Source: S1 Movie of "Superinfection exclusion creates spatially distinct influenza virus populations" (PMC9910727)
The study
The authors use two isogenic reporter influenza A viruses (ColorFlu, based on the laboratory strain PR8) that differ only in the fluorophore fused to the viral NS1 protein. They ask when and where two related viruses can infect the same cell, in single cells, in spreading infections in culture and in mouse lung.

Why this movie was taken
It is the live-cell view of infection spreading through a cell layer, alongside still images of plaques taken every 24 h. A confluent monolayer of MDCK (dog kidney) cells was given a mixture of the two viruses (methods: MOI 0.5) for 1 h, then covered with agarose as in a plaque assay. Green is eGFP virus, red is mCherry virus; cells expressing both would look yellow. Uninfected cells are unlabelled. Single panel, a tiled field on a Zeiss live-cell microscope, 20× objective. The methods say one image every 15 min over 72 h; the file has 90 frames, so the time per frame and the start time are unsure. No clock or scale bar is visible.

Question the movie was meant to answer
How do infected cells in and around plaques behave over time?

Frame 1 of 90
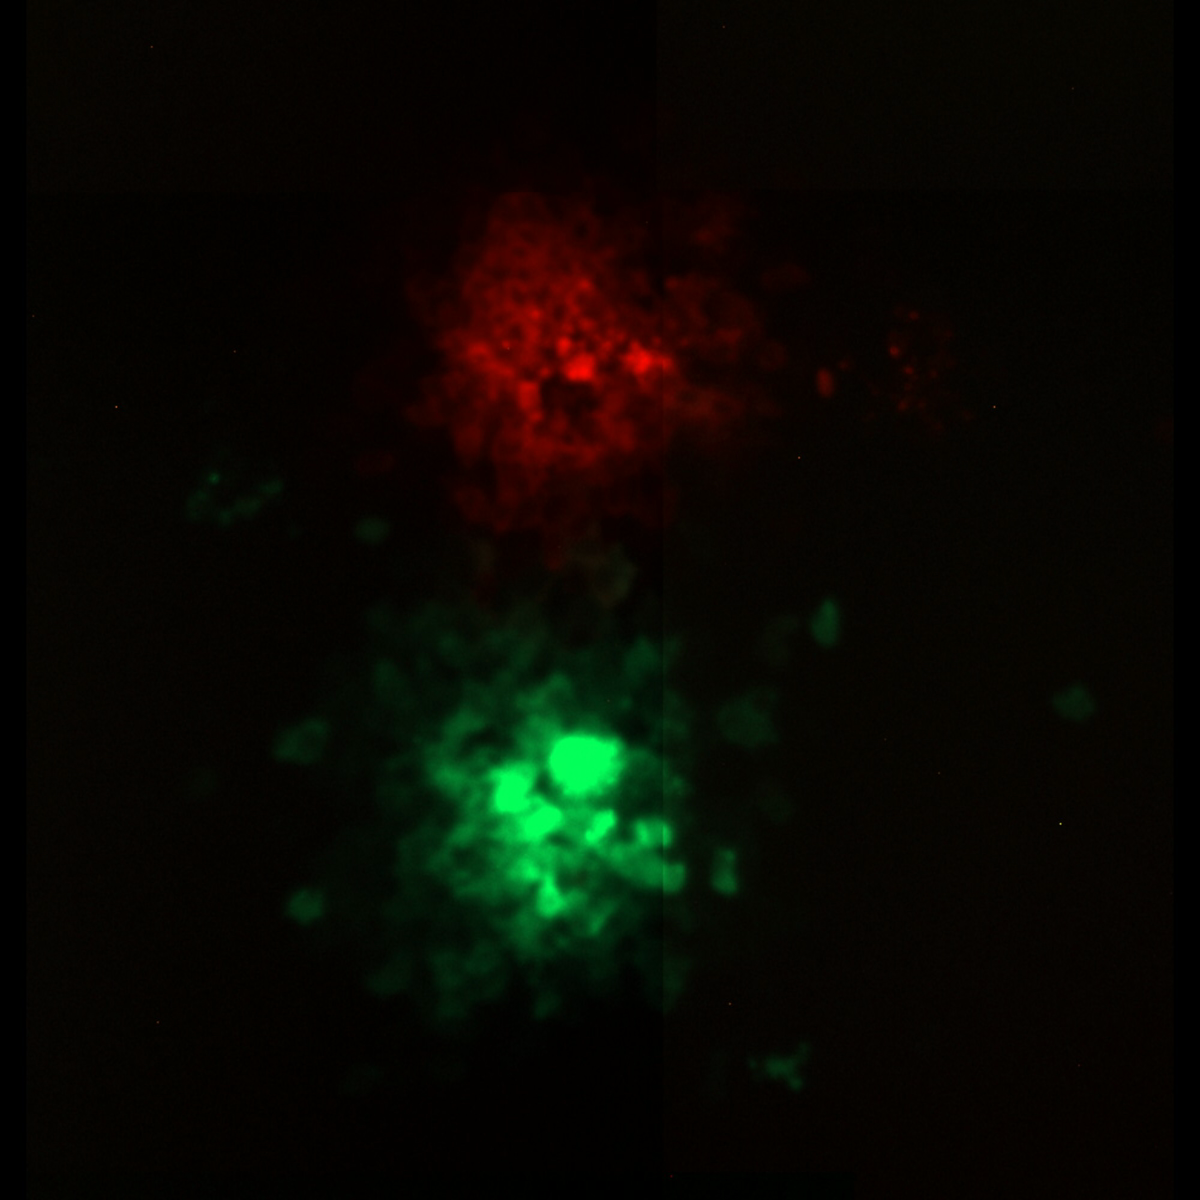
A sheet of MDCK cells carries two influenza viruses that differ only in whether NS1 is fused to eGFP or mCherry. NS1 is made only after viral genomes reach the nucleus and are transcribed, so fluorescence marks cells actively expressing viral genes, while uninfected neighbours stay dark. New virions bud from the surface. Agarose limits their diffusion, so infection passes mostly to nearby cells and builds a plaque. The experiment asks what happens where two such infections meet: do the viruses share cells, or does the first virus block the second (superinfection exclusion)?

Infection is already well past the first cycle. One focus expresses mCherry and the other eGFP almost exclusively, so each was probably founded by a single virus. Both fade outward from bright centres, as expected if the outer cells were infected more recently. The gap inside the mCherry focus and the intense clumps in the eGFP focus may be lost and rounded, dying cells. Separate eGFP-positive cells suggest some virus travels beyond the edge, though late-expressing inoculum infections are possible. A few faint cells between the foci seem to carry both signals, perhaps early coinfection. So few foci imply an effective dose well below MOI 0.5.

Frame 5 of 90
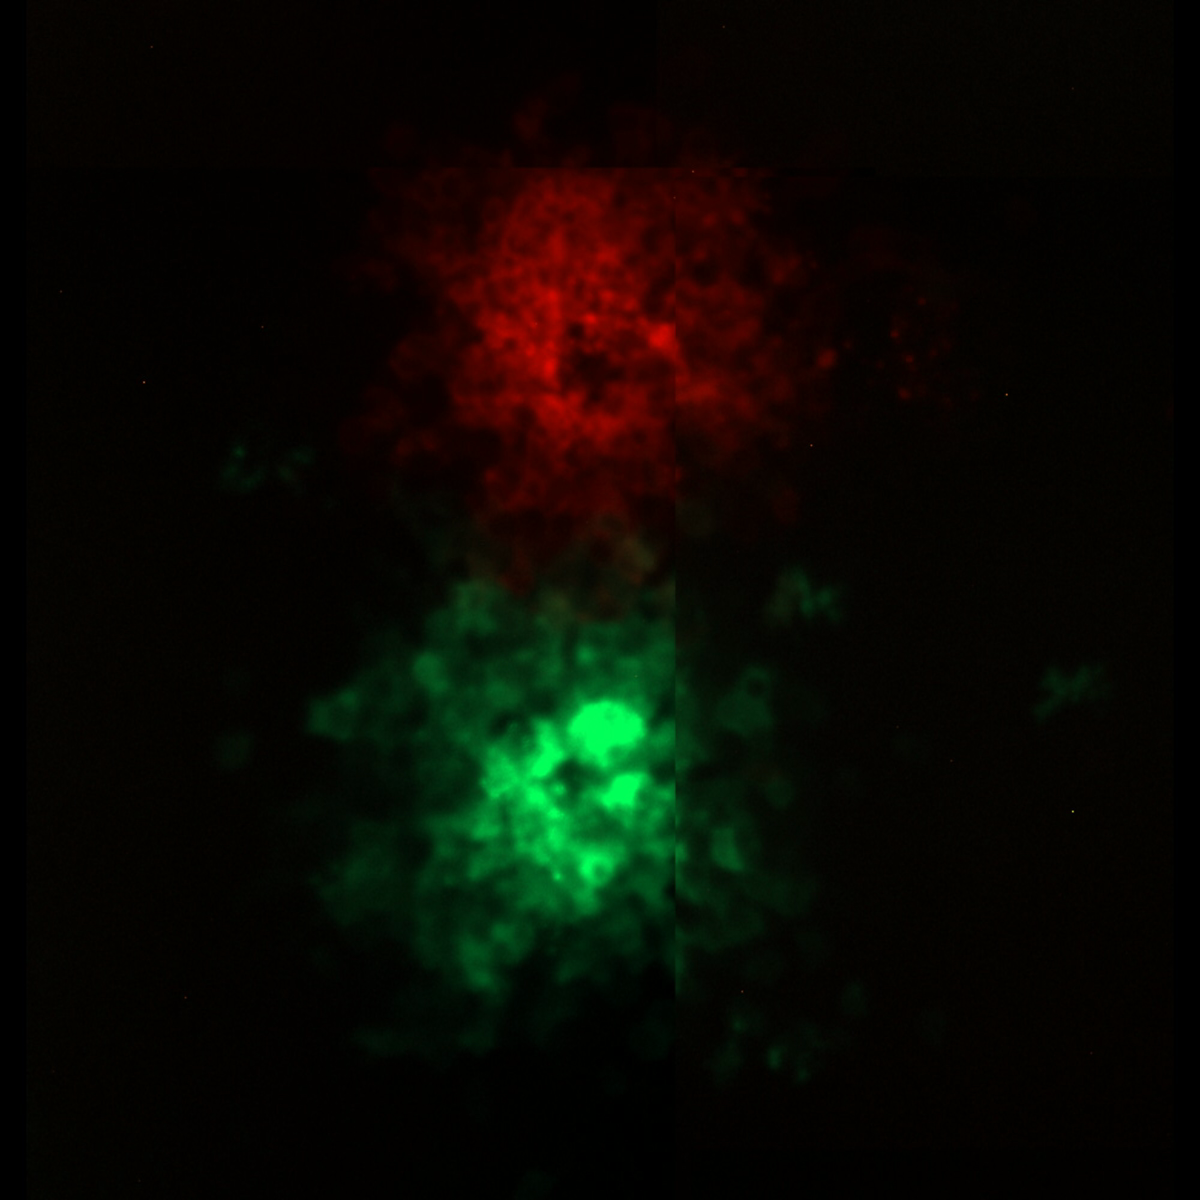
Both viruses are recruiting new cells at their edges: each focus has widened by roughly one or two cell widths as previously dark neighbours begin making NS1, and recently lit cells brighten. One influenza cycle takes many hours, so these cells were probably infected before the movie began and are only now expressing enough reporter to be seen. The true infection front therefore lies further out.

The foci now nearly touch. Along the contact zone, a few more dim cells carry both signals, whereas the interiors stay single-virus. That is what superinfection exclusion predicts, since only cells reached by both viruses at nearly the same time would be shared, but blurred light from neighbouring cells could mimic some of the overlap.

Older infected cells are deteriorating. Two compact eGFP-positive satellite cells break into irregular pieces, probably by apoptosis, and the eGFP centre reorganises around dark gaps. The straight drop in signal is a tile seam, not an infection boundary.

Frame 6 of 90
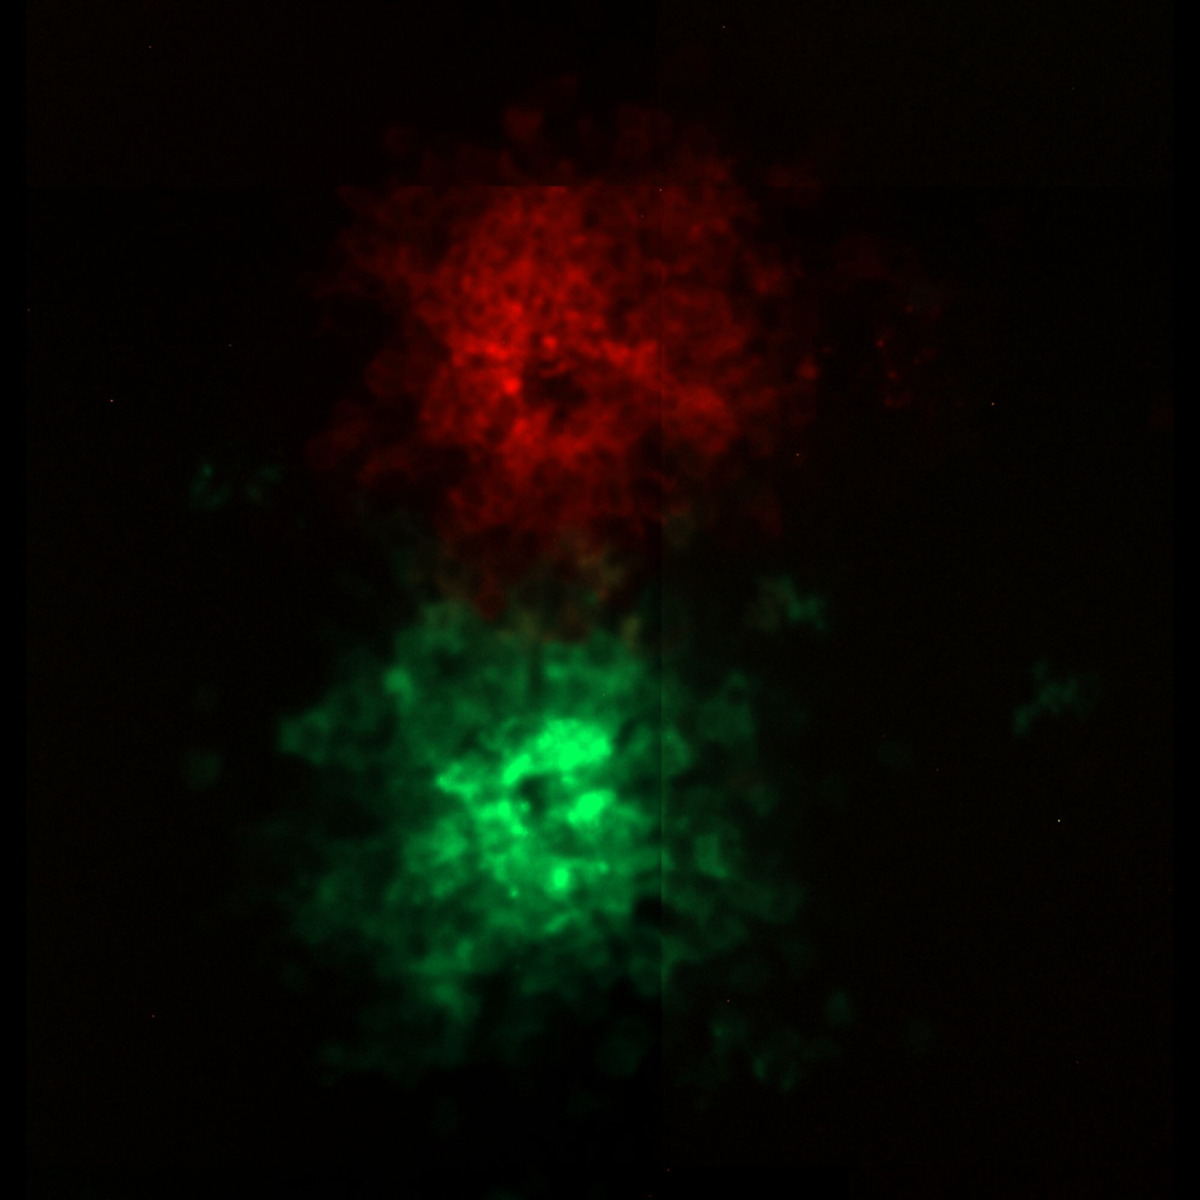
Both foci are still growing at about their earlier pace: the area of clearly NS1-expressing cells rises by roughly a tenth in this one frame, as dim rim cells brighten. Meanwhile the oldest part of the eGFP focus keeps remodelling. The rounded, intensely eGFP-positive clump beside the central gap has loosened and joined a neighbouring bright patch, so the strongest signal now arcs along one side of the hole. Probably these heavily infected, dying cells are losing adhesion and shifting within the damaged sheet, though cells moving in or out of focus could contribute. The gap in the mCherry focus persists at similar size.

The foci and satellites shift together, so this is field movement rather than migration, and the weaker tile seam makes small brightness gains beside it unreliable; the growth is clear away from the seam.

At the contact zone, a small cell carrying both signals becomes clearer, but shared cells remain dim and confined to a narrow strip. Neither virus visibly advances into the other's bright interior, which fits superinfection exclusion but is too short an interval to test it. A satellite off to the side also seems to contain both signals, possibly in adjacent cells.

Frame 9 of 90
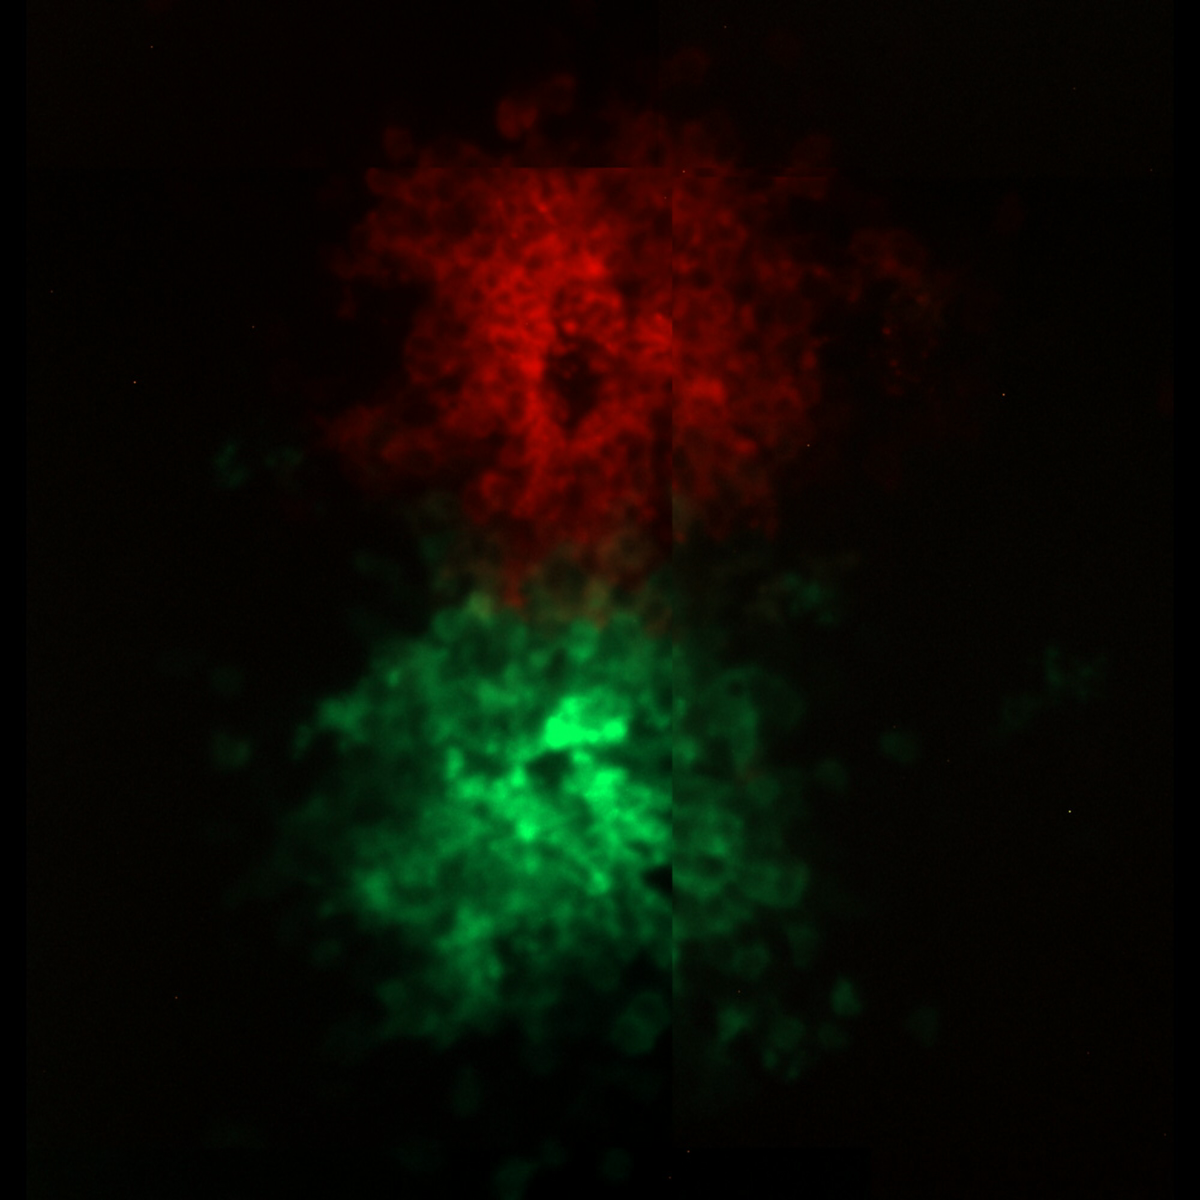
The mCherry focus is now losing the middle of its cell sheet: its central gap lengthens steadily to roughly twice its earlier extent, while the surrounding cells stay bright. Its oldest infected cells are probably dying and detaching, with tension in the remaining sheet perhaps helping to pull the hole open. In the eGFP focus, the bright arc breaks up, leaving one intense clump above a gap that changes shape more than size.

Death also reaches the eGFP margin. A cell at a protruding tip rounds into a compact bright body, then gives way to dim, irregular pieces within about a frame, which suggests apoptosis or lysis. The older broken satellites fade as their reporter disperses.

Spread still outweighs this loss: each focus gains about 15-20% in labelled area as rim and outlying cells brighten, so viral expression continues to rise outside the damaged centres. At the contact zone, mCherry strengthens and one eGFP-border cell gains a mixed signal, but apparent coinfection remains a thin strip, consistent with exclusion.

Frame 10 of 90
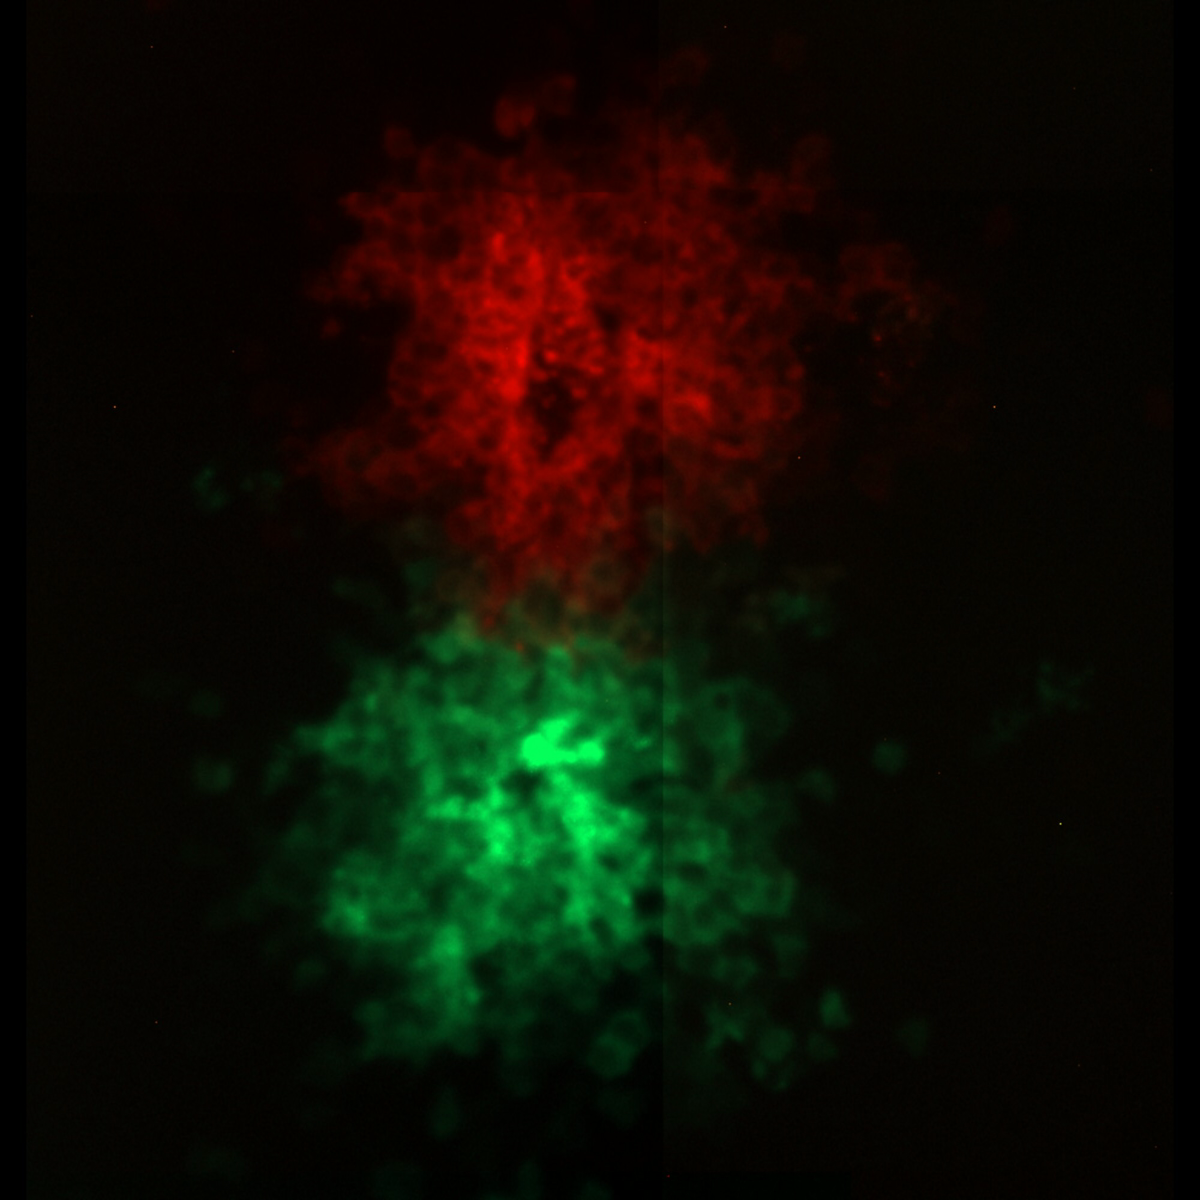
The mCherry focus stays broken around its oldest cells, but its central gap has stopped widening and is, if anything, about 15% smaller. Its rim is still beaded, and small mCherry-positive fragments still lie inside the opening, much as one frame ago. These are probably apoptotic bodies or remnants of detaching cells.

In the eGFP focus, the intense clump above the gap narrows and splits into lobes, suggesting that a few heavily infected cells are rounding and shrinking. Beside the former seam, a dark, roughly cell-sized spot is now whole. It was cut off before, so it is not a new loss.

The whole field has jumped together, so neither focus migrated. Both foci still widen by several per cent as rim cells brighten, whereas the contact zone keeps the same dim ring-like cells carrying both signals, with no clear new recruits. Spread into uninfected cells is therefore continuing without more visible sharing, although one frame adds little to the test of exclusion.

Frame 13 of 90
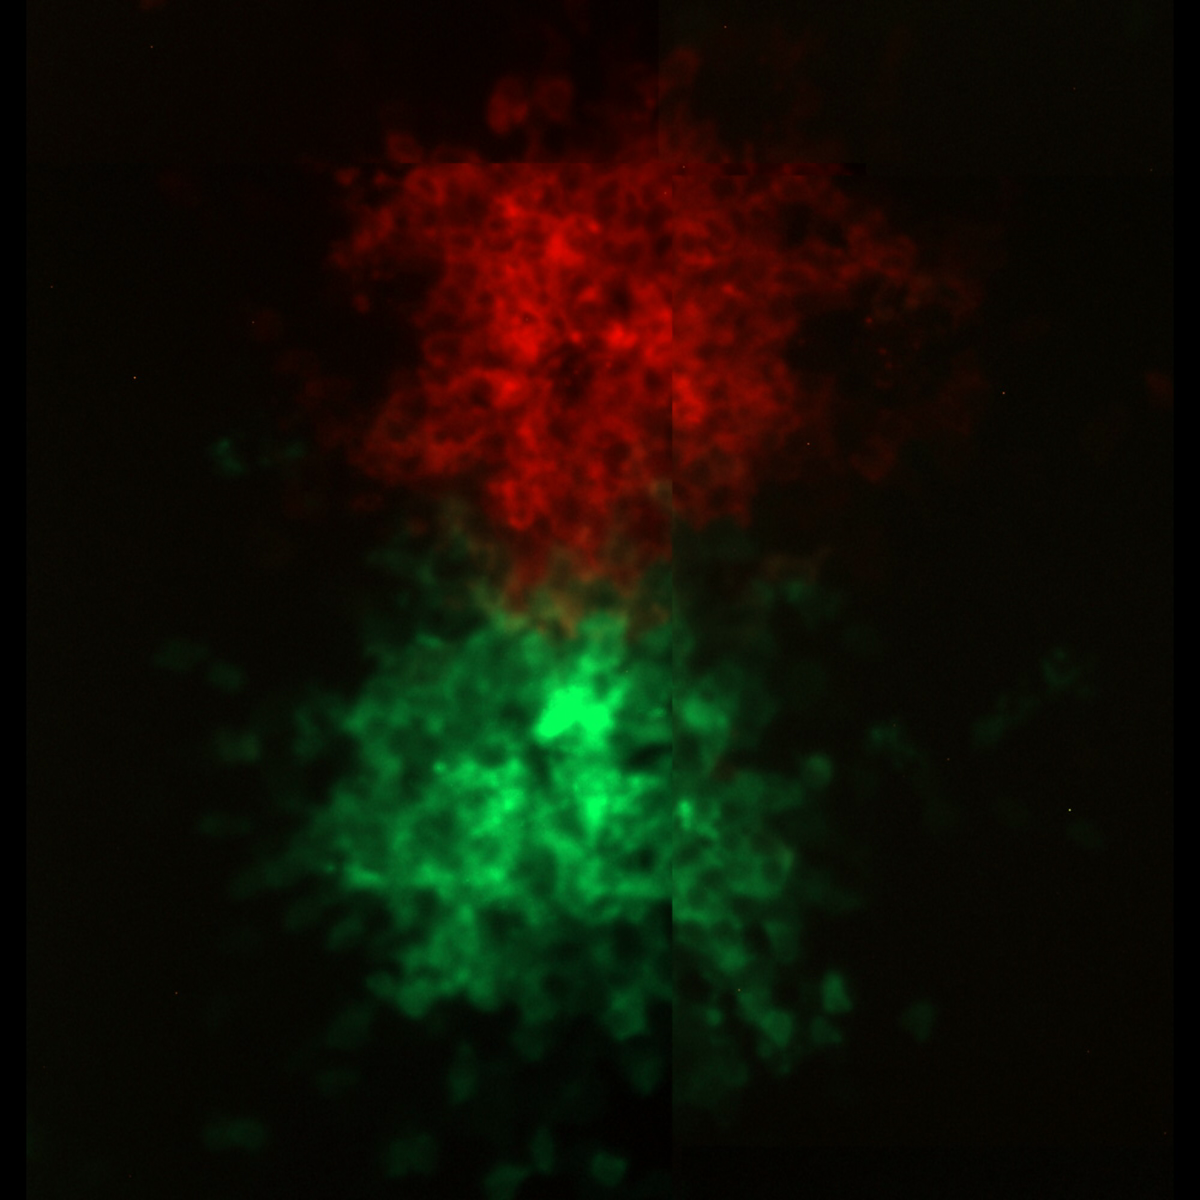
The sheet is closing the gaps in both foci, so death and repair are running together. The hole in the mCherry focus shrinks steadily to about half its area, leaving a dim, mottled patch as mCherry-positive cells occupy its space. MDCK sheets elsewhere seal such gaps by crawling and actomyosin contraction (PMC4510701), and infected cells are probably still doing that here. In the eGFP focus, the gap under the intense clump narrows and the round spot near the seam fills, while a dark slit sharpens nearby. The clump's lobes merge into one mass, perhaps dying cells squeezed together.

Infection also continues outward: the mCherry focus's side arm brightens, as do outlying eGFP-positive cells. One compact eGFP-positive satellite becomes dim and irregular, probably dying.

At the contact zone, cells with both signals brighten slightly but remain a narrow strip, still consistent with exclusion.

